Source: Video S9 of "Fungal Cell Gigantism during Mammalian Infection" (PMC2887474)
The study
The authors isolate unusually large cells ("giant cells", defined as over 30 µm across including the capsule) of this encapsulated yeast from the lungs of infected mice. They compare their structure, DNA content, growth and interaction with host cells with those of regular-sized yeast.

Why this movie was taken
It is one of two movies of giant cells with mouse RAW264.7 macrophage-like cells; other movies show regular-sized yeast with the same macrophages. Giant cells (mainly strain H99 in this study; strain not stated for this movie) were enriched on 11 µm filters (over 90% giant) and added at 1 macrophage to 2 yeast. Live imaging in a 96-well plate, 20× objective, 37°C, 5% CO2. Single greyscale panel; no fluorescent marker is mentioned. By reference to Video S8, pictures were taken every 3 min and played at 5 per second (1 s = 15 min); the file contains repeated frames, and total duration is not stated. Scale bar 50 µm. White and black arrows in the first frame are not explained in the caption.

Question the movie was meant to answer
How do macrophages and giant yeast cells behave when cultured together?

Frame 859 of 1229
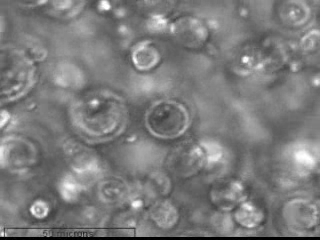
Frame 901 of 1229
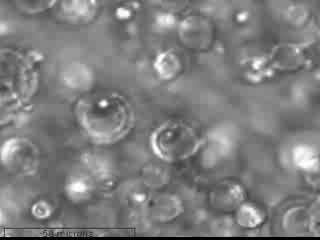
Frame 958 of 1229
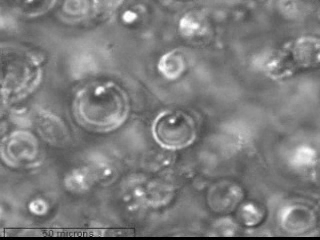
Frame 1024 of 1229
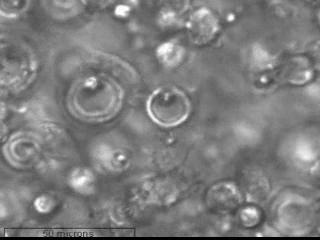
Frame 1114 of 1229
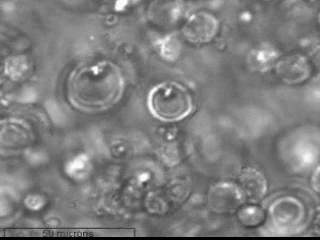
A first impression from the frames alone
A macrophage sheet arcs around the giant at a constant stand-off, as if draped on the invisible capsule. At 1015, 1024 and 1050 the thin curved edge of the macrophage process runs roughly concentric with the central giant but clear of its visible wall. By rough measurement against the scale bar the arc lies about 16-18 µm from the yeast centre at several points, while the visible wall lies about 10-11 µm out. That leaves a fairly even gap of about 6 µm with nothing visible in it. A freely spreading lamella has no reason to copy the curvature of a wall it does not touch. One lying on a transparent polysaccharide capsule would. The implied diameter, about 32-36 µm, agrees with the background's definition of a giant cell (over 30 µm including capsule). If so, the macrophage engages the capsule surface and never reaches the wall, and its edge reports where the capsule ends. The notes describe this as a lobe over the shoulder and do not use its spacing. A curved cell edge at another depth could give a similar arc by chance.

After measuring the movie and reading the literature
Macrophage edge near giant yeast, no fixed gap
In one contact on one giant yeast, a thin macrophage edge curves past the visible wall about 5-10 µm away, but the spacing changes with time, there is visible material in between, and two other measured contacts come up to the wall in projection, so the edge cannot be read as an outline of the hidden capsule.

Three tests that the claim needs cannot be run on this material: a capsule label, depth information, and an acapsular yeast. What follows rests on one arc at one giant, plus two other contacts.

A macrophage lying on a thick, transparent capsule might trace its outline. The first reader proposed this for a curved edge beside the central giant, so I asked whether that edge keeps a fixed, empty distance from the wall.

The edge is real. It is straight near frame 950, bows over the upper right shoulder by 1000-1030 and breaks up by about 1060. At 1015-1048 its shoulder part lies 15.5-18.6 µm from the yeast centre, close to the reader's figure, outside a visible ring of about 10 x 8.7 µm.

The fixed, empty gap does not hold. The median gap grows from 5.8 µm at 1012 to 8.7 µm at 1036 with the ring unchanged, and moving the hand-placed seeds hardly alters this. In all six frames where it was traced up-left, the edge runs off to gaps of 11-14 µm. Over its whole traced length a straight line fits better than a yeast-centred circle in 6 of 8 frames, one of them nearly a tie. Granules and a strand lie in the gap; its texture exceeds both matched sectors in 13 of 13 frames, though diffraction rings add to this and it does not exceed the area outside the arc in two frames.

Two other contacts serve as controls. Beside the same giant at 460-466, a macrophage's dark border runs to the ring. In Video S8 at 160-174 a lobe comes within 0-2.5 µm of a giant's ring. Both are projections, and a soft capsule may be indented, so they do not show that a capsule is absent.

Some results favour the reader. On the shoulder alone the concentric circle is clearly better in 1024 and 1030 and about equal in three more frames, and the median gap stays at 7.8-8.7 µm from 1024 to 1048. Giants with capsules this thick appear in Figures 1, 3 and 4.

The best reading is ordinary: a thin macrophage lies against or over the giant's shoulder and the arc is its free outer edge. That the material in the gap belongs to it is inferred. The source paper already reports that macrophages engage and seem to adhere to giant cells without engulfing them; capsule-to-membrane contact is known for ordinary yeast, and phagocyte contact with titan cells from PMC2887476. The capsule reading remains possible at about one in ten.

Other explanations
1. Sheet draped on the capsule (about 12%). For: capsules several µm thick are shown on giants in Figs 1B, 3B, 4B; radius 16-18 µm gives 32-36 µm total; the shoulder is concentric in 2 of 8 frames and tied in 3. Against: the moving gap, tangential continuation, material in the gap, and 2 of 2 other measured contacts near the ring. A soft capsule could be indented and excuse the contacts, but then the edge does not report its boundary.
2. Edge at another depth crossing by chance (about 30% as a contribution, compatible with the best explanation). Single plane, 20x; S8 lobes overlap the ring in projection. Equally, depth overlap could make the two counter-contacts look closer than they are. Not decidable.
3. Diffraction ring of the yeast (under 3%). Rings are present, but the edge extends beyond them, moves and breaks up.
4. Repeated or compressed frames (under 3%). Repeats exist (204 changes over 410 kept frames), but the edge moves through many distinct images.

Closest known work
Nearest opened: PMC2887474, the source: macrophages adhere to but do not engulf giant cells. What would be left as new is a constant edge-to-wall spacing set by the capsule, and that is the part that fails.
PMC2887476 (opened, passages): titan cells in contact with host phagocytes but too large to be taken up; no gap measured.
PMC3931709 (opened, passages): electron microscopy of ordinary encapsulated yeast, preserved capsule often in direct contact with the macrophage membrane; the general fact, but not giants or live edges.
PMC8467747 (opened, passages): capsule over 15 µm during titanization, recognised by engineered T cells; no macrophage edge.
PMC4478440, PMC3257238, PMC3102711: search listing only, not opened.

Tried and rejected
First ellipse fit jumped between rings and was discarded; polar plots used only for rough positions. Refit checked by overlay. Neighbour fit in 1015 failed (negative distance), not used; in 1036-1051 hand-picked edge points lie 3.7-5.3 µm from the neighbour's ring, an approximate value. S8 frame 180 fit is off (radii 11.4 x 10.6 against about 10.5 elsewhere) and is not counted. Circle fits to the shoulder (R 108 to 19 µm) are weakly constrained, so the line-versus-concentric test in a check is used instead. My earlier hand estimate that a straight tangent would vary by 3-4 µm is replaced by that test. Wall-to-wall spacing of the two giants (about 10.5-12 µm) decides nothing without depth and capsule sizes. S1 gives no usable capsule edge.

